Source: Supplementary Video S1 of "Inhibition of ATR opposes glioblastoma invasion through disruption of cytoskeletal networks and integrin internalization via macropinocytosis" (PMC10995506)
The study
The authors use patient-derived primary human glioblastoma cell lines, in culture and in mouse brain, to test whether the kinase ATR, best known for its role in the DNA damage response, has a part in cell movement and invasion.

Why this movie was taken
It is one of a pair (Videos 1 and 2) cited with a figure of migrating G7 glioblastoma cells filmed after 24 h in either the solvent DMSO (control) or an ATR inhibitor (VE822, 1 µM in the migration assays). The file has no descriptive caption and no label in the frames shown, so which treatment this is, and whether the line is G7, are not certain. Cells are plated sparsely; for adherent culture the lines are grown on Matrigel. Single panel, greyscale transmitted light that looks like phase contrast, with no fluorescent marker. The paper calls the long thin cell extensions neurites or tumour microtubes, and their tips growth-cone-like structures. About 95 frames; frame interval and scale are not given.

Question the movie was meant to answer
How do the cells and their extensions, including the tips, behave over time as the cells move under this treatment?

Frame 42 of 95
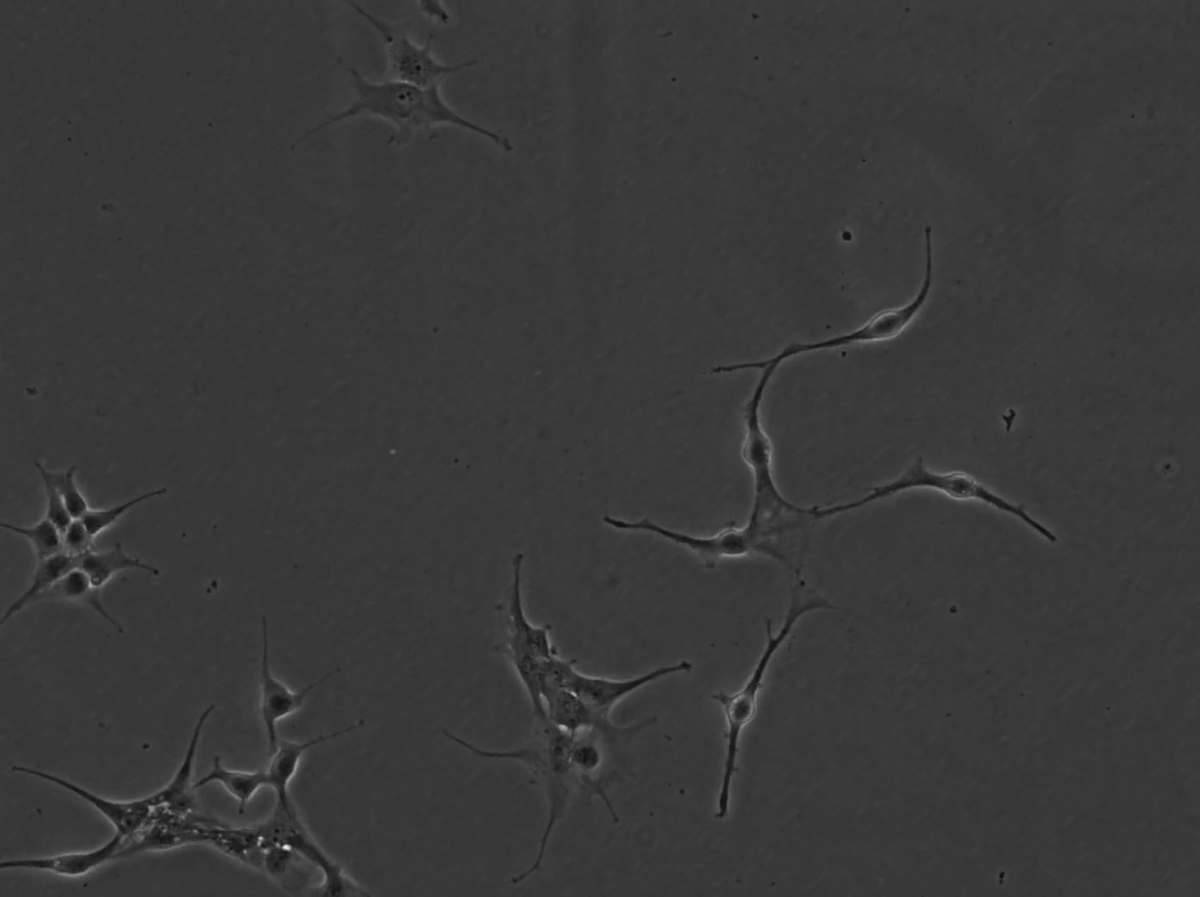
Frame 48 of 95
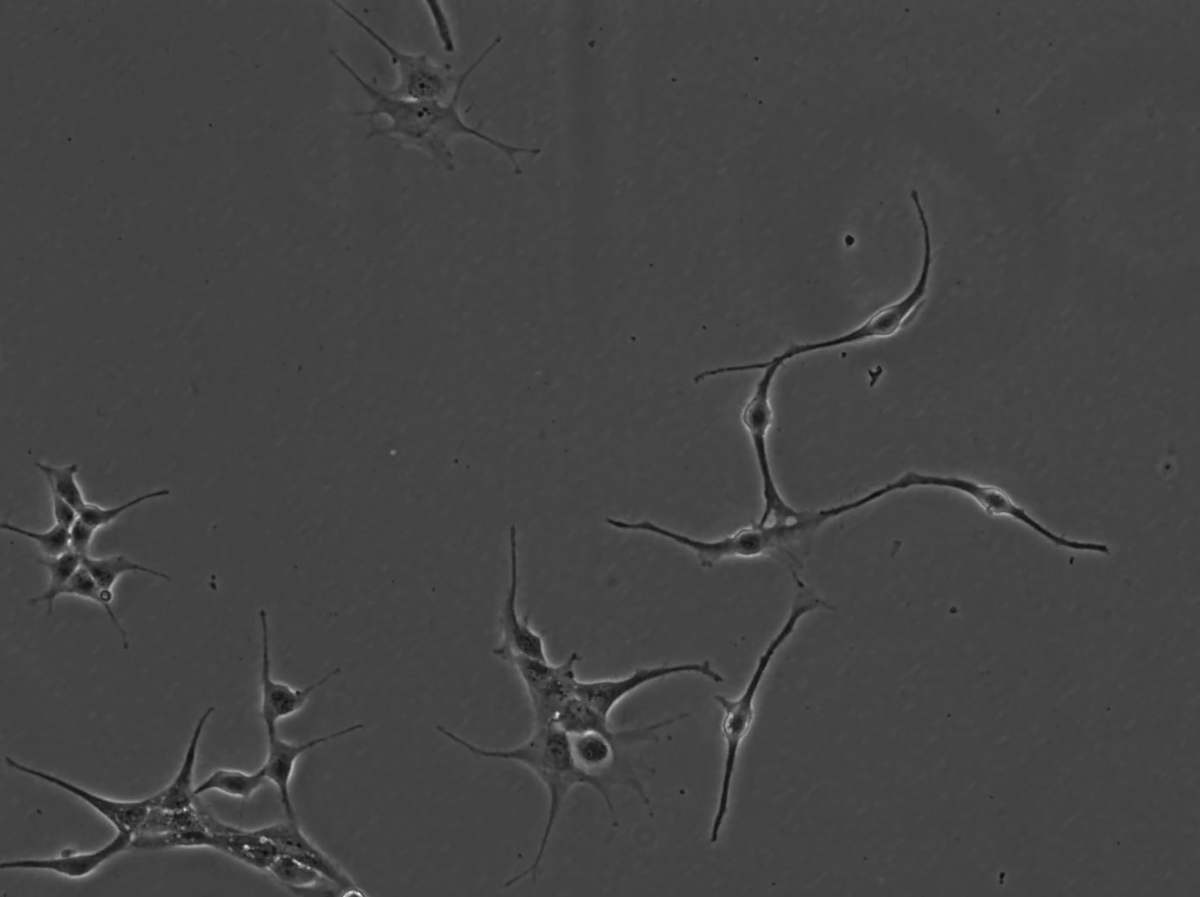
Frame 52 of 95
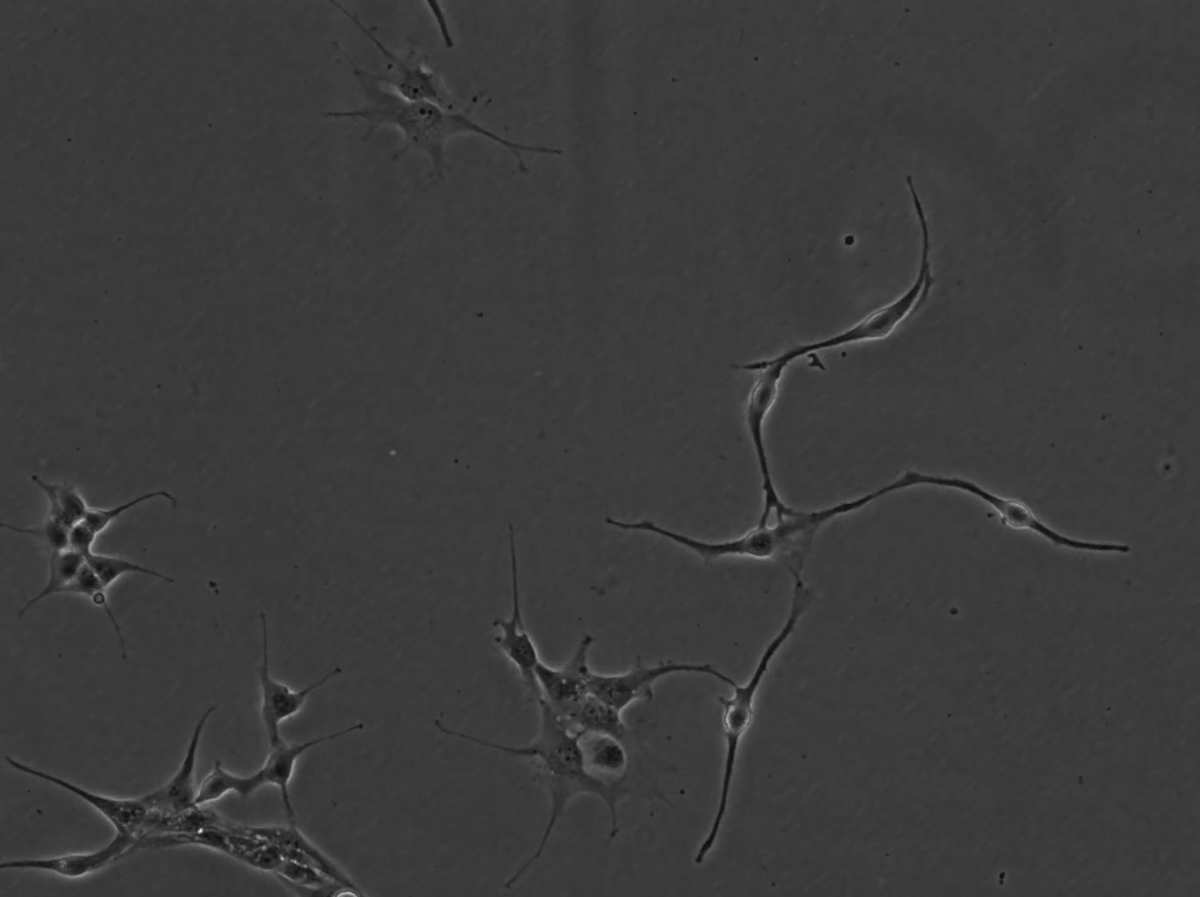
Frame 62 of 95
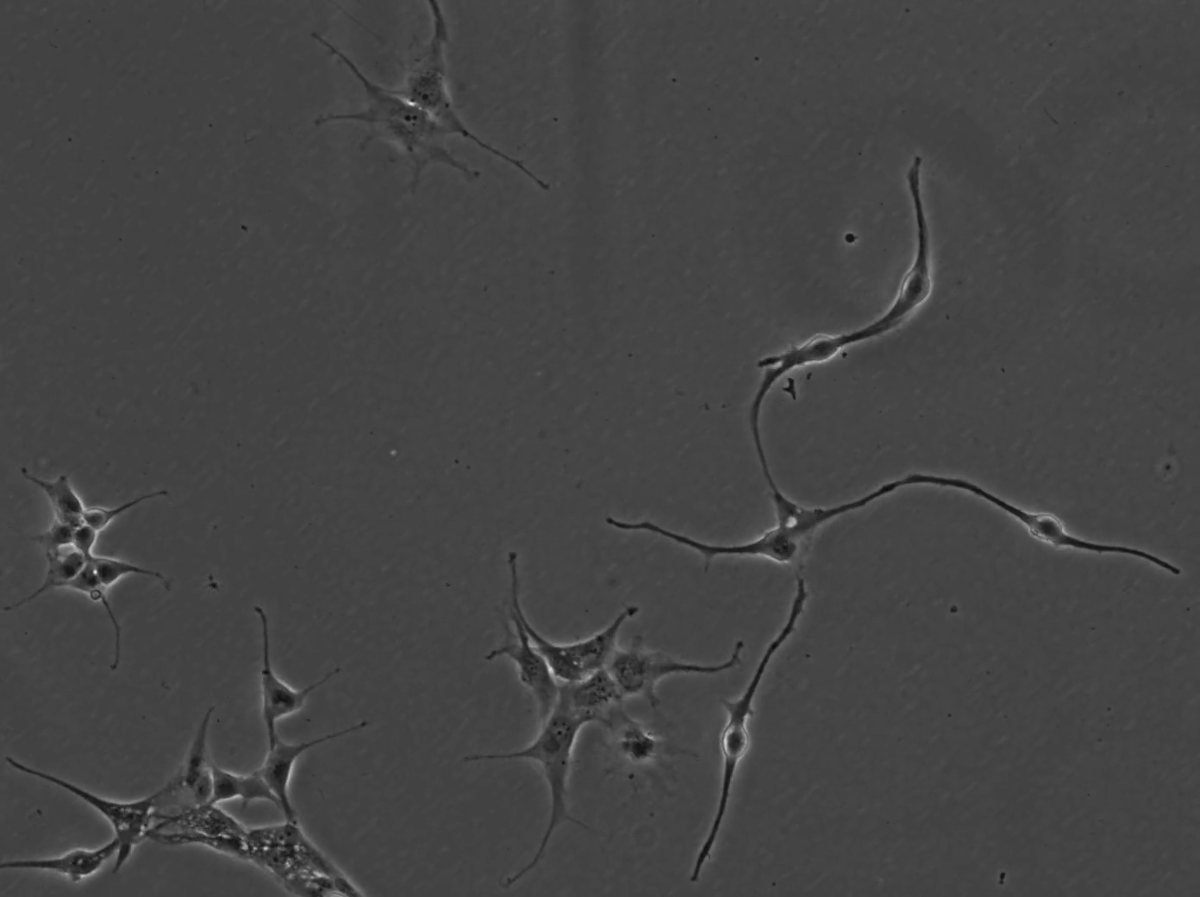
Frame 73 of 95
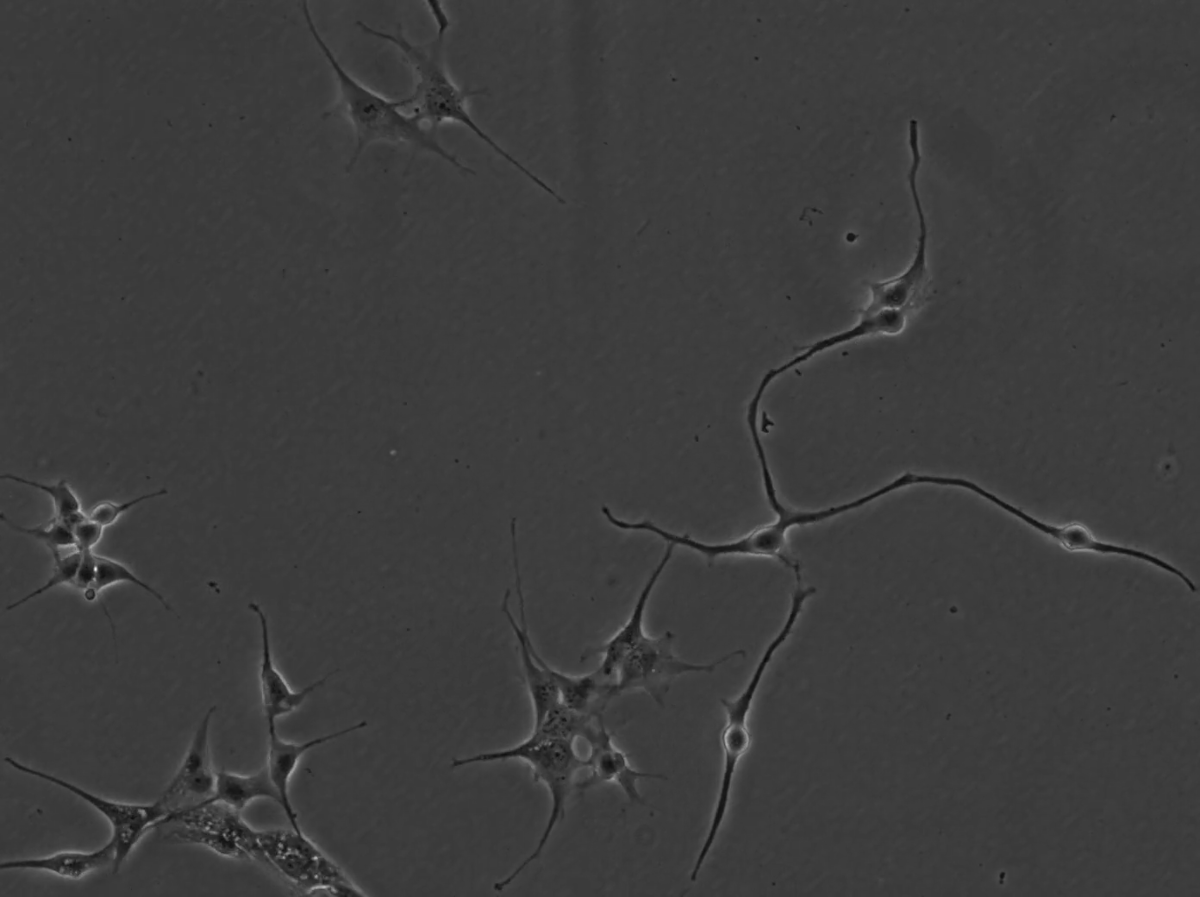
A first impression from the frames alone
Cell-in-cell-like structure that appears to open and release a living, migrating cell. Frames: a compact dark body sits in the group from about 35-43. By 46-54 it lies in a round bright space with a crescent on one side. The space shrinks around 57 without a visible division, and the dark core is displaced progressively outward to lie outside by 60-62 with fine radiating fibres. It puts out processes from about 68, stands apart by 82 and travels to the field edge by 95. Established: a round core in a vacuole-like space with a crescent is a common look of a cell engulfed by a neighbour, and engulfed cells can escape. Inference: escape of an engulfed or overlain cell fits the sequence better than mitosis (it lasts longer and yields one body) or death (the cell recovers). It may be a poorly spread daughter of the 22-23 division.

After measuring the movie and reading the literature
Rounded tumour cell leaves its cell group
One small tumour cell sits in a bright space among its neighbours for about three hours, briefly loses its dark look, and then crawls away alive, but the movie cannot show that it was ever inside another cell.

No test that could prove one cell was inside another can be run on this movie: there is no membrane colour, nuclear marker or z-section. What follows concerns one cell in one movie.

The sequence the first reader described is largely there. A small dark core sits in a bright space among its neighbours at 44-55, is at the edge of the group by 60-62, grows processes, detaches and travels to the field edge by 95. At about 15 minutes per frame, inferred from the match with Fig 4A, the bright space lasts about three hours.

Three facts weaken the idea of release from inside a cell. The core can be followed in 20 of 20 frames from 42 back to 23, into the cluster left by a mitosis, although a swap in the crowded frames 23-26 is possible. Thin processes lie on its free side before, during and after the bright space, and clearly radiate from it at 57-66; that the earlier ones are its own is inferred. A bright halo was already there at 29 and 36.

Other measurements go against my ordinary reading. With properly centred controls, replacing faulty ones in a check, isolated rounded cells show a dark outer rim in 0-3 of 36 directions and rounded cells in groups in 8-16. The core rises from 12-14 to 28 at 44-45 and falls to 11-12 by 54-55. That is what temporary wrapping would give. The halo is also fainter than a freely rounded cell's. But a scan of all dark compact bodies found 16 hits in S1, and 9 were other bodies, mostly in the left group, with scores up to 27. A dark rim can therefore come from lying among neighbours. It does not settle the matter.

There is also a gap in the record: the dark area falls from 365 px at frame 51 to 1 px at 57, leaving a thin ring, and returns to 308 px by 62, with no global focus change. A height change, brief flattening or collapse of a fluid space could do this. Identity across the exit therefore rests on position and the fan.

I put a rounded cell in a pocket, later left behind as its neighbour withdrew, at 55%; engulfment or deep wrapping with release at 20%; a fluid space of its own at 20%. S2 shows no repeat, though its scan is weak. The paper and Figs 2-4 and S2-S4 do not show it. Entry after mitosis is established in epithelial cells and release has been cited; only a proven glioblastoma case would be new.

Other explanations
1. Engulfment or deep partial wrapping with live release: about 0.20. FOR: rim time course at 43-50, arc along the lower edge, live exit, recent division. AGAINST: no entry seen; right side open; processes on the free side; grouped cells reach rim 27 without exit. Needed test: z-sections with membrane colours, not available.
2. Large fluid space in the cell itself, collapsing at 55-58: about 0.20. FOR: abrupt shrinkage leaving a vesicle-like ring; large vacuoles occur in these lines. AGAINST: paper's vacuoles are mostly multiple and induced by ATRi, while this movie is probably DMSO; space adjoins gaps between cells at 41-46. Needed test: dextran or membrane dye.
3. Dying cell or fragment: about 0.04. FOR: lobed at 62-66, rounded and blebby at 88-95. AGAINST: extends processes and travels.
4. Focus, stage or splice artefact: about 0.01. A local height change at 57-58 is not excluded.
5. Second mitosis: negligible; one body before and after.

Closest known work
Nearest: PMC5505699 (opened, passages), mitosis-driven entosis in adherent cells; in every event analysed the inner cell entered during or shortly after mitosis, shown by live imaging and CLEM. Same: recent division beside adherent neighbours. Differs: epithelial lines, entry demonstrated; here entry is not shown.
PMC5624876 (opened, passages), entosis stages in adherent A431 and MCF7: a flattened protrusion of the outer cell encircles the inner one, and earlier reports of release of internalised cells are cited. Same: arc partly round a rounded cell, later free. Differs: confocal/EM proof.
PMC8534218, PMC9102690, PMC10907354: not opened, abstracts only; leads.
Left as new if engulfment were proven: only the cell type (patient-derived glioblastoma) with live release. Glioma-directed searches returned no such case; a small search, not proof of absence.

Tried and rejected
First rim-closure controls (mitotic cells scoring 20/36): mis-centred, withdrawn and rerun. Rim closure as proof of enclosure: rejected, because 9 of 16 hits in S1 are other bodies, almost all ordinary cells of the left group. Global focus, drift or splice as cause of the 57-58 loss: rejected. Automatic track after 81: failed, replaced by eye. Naming which body at 22-26 is which: unresolved, since 3-4 bodies are seen where one two-way division gives 2; the core could be the earlier crescent body of 3-17.

